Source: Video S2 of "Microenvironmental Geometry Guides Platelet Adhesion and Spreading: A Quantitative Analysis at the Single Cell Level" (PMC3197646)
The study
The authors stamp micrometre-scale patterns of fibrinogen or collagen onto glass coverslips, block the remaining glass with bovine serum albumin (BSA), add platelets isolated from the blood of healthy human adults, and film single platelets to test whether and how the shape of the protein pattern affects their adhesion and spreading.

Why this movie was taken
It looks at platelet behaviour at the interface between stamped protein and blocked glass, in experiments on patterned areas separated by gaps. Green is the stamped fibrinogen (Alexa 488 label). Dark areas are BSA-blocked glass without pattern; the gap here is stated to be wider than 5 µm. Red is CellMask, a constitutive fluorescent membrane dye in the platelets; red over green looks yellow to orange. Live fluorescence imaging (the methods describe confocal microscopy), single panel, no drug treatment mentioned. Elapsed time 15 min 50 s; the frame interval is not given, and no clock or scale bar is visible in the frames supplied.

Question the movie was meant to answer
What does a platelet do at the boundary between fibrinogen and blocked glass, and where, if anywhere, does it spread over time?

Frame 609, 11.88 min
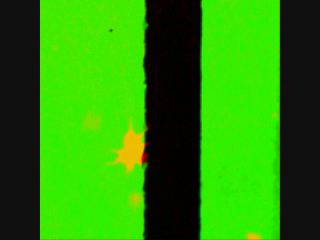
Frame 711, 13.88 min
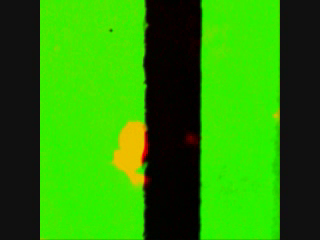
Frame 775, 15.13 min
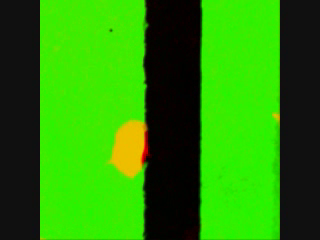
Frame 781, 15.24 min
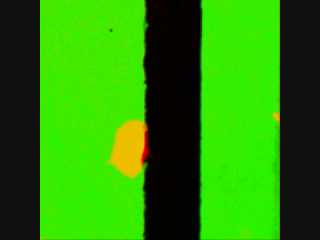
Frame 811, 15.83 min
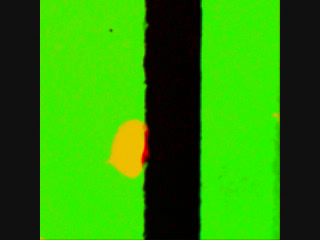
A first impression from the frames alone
The overhang spans two protein outcrops that were there from the start. Frames: the first frame, before the platelet reached the border, already shows a small fibrinogen bump and a hook jutting toward the gap. From about 12.7 min to the end, the overhang's two ends lie at these two features, and the free edge runs nearly straight between them. The process that seemed to reach past the ligand from about 10.8 to 12.2 min left the border at this same bump, and the cell corner later settled there. Established: cells on concave adhesive patterns can span non-adhesive stretches between anchored points, with edge shape set by tension. Inference: the overhang is probably a tension-spanned edge held by two ligand outcrops, not an undirected bulge, and at least one apparent excursion over BSA may have been bound to a fibrinogen outcrop. The notes call the strip parallel to the border and do not identify its end points.

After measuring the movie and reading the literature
Platelet's rim ends near bumps in protein border
In one filmed platelet, a thin rim over bare glass ends near two irregularities already present in the protein border, but it covers only one of them, and platelets in two other movies made similar overhangs beside smooth borders, so the irregularities are not shown to hold the rim up.

The first reader proposed that the thin rim this platelet keeps over bare glass is a taut edge held by two fibrinogen outcrops. The tests that would show this, actin or myosin labelling, adhesion imaging and an inhibitor, do not exist for this movie, and only one cell is available. The geometry is partly right; the cause is untested.

The outcrops came first. Before the platelet arrived the green border had a bump at y=129, a dent at y=159 and a hook at y=165, and the image did not drift. Late on, the overhang lies between about y=126-130 and 163, and membrane covers the bump. Once the display offset between red and green is removed, the late edge over rows 132-153 follows the bump-to-hook line within 0.3 px and is slightly concave. This favours the proposal and corrects my earlier statement that the edge lay outside that line.

Other measurements go against it. Over rows 156-162 the edge steps 1.6-2.4 px inward, so the rim ends in the dent where the platelet landed, and the hook tip carries little membrane. That lower boundary first appeared at about 6 min; the upper end arrived only gradually, up to 14.7 min. Between 12.9 and 13.9 min the edge was convex, like a protrusion. The process leaving the border at the bump reached 6-7 px beyond it, over glass with no detectable fibrinogen.

Overhangs also form without outcrops, in 2 of 2 other cells that could be measured. In Video S4 the border under the arm is smooth to 0.5 px, yet the overhang is 4.4-6.7 px at most thresholds. In Video S3 it is about 4-6 px beside a collagen border smooth to 0.4 px where uncovered, but that overhang later shrank away, so it is not a perfect match for a lasting rim. Part of the coincidence is built in, since overhang is measured from a border that juts out at both places; random placement matches as well in 4-17% of cases.

The source paper uses Video S2 for confinement, reports spanning of small gaps and off-protein spreading, and shows actin at gap-facing edges, without discussing border outcrops. Its Supporting Information S1 was not available. Tension arcs over passivated areas are known in U2OS cells, and platelets extending past fibrinogen patterns are reported.

I judge an ordinary rim that protruded and then straightened most likely (about 0.5). A tension edge between bump and hook remains possible (about 0.2).

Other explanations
1. Tension edge held by bump and hook, as proposed. For: corrected edge lies on the chord for rows 132-153, late slight concavity, bump covered, brief red at the hook. Against: 1.6-2.4 px inward step at rows 156-162, weak hook-tip red, earlier convex phase, overhangs without outcrops in 2 of 2 other cells. About 0.2.

2. Tension edge between the bump and a separate attachment near (148,155) over glass with no visible fibrinogen. For: widest point at median y=154, interquartile 151-154; pre-cell green there is 0-1. Against: it wandered to y=146-147 around frames 671-681; may be a body remnant above glass or ligand below the clipped display range. About 0.2.

3. Display spread of red over the border. For: apparent width is 2.3-4.3 px depending on threshold, and removing the offset at the bump takes away 0.6-2.2 px late on. Against: a rim remains at every threshold. It explains part of the width, not its existence. About 0.05. 

Remaining 0.05: other causes.

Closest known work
Nearest: PMC8391736 (opened, passages): U2OS cells on cross-shaped patterns bridge passivated areas with near-circular inward actin arcs. Same proposed mechanism; differs in cell type, scale, designed geometry and actin/myosin evidence. 
PMC3197646 (source, opened): platelets span protein-to-protein gaps up to 4-5 um; no analysis of border outcrops. 
PMC4776100 (opened, passages): platelets on fibrinogen-coated holes avoid them or spread partly over and retract; topographic holes, not ligand gaps. 
PMC13136703 (opened, passages): platelets occasionally extend beyond fibrinogen micropatterns; same overhang kind, no outcrops. 
PMC12355061 (opened, passages): platelets on 4 um fibrinogen lines; passages read did not address overhang. 
PMC10465724 (search abstract only): contractile actomyosin bundles in platelets. 
Left as new: only that accidental irregularities of a stamped border might locate the ends of a platelet's free edge; not established here.

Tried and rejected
Drift or pattern distortion: rejected. Repeated frames: 64 consecutive kept pairs near-identical, no effect on geometry. Edge outside the bump-hook chord as evidence against tension: withdrawn, because it disappears after offset correction. Excursion held wholly on the bump: rejected, tip over dark glass. First S3 overhang table: poor border fit and fixed threshold, replaced by a check. S3/S4 border residuals under the cells in a check, and covered S3 rows in a check, are spoiled because red replaces green there; only uncovered rows and columns are used. Literature searches for platelets pinned at irregular borders found none. Cannot be run on these data: actin, myosin, adhesion or inhibitor tests.

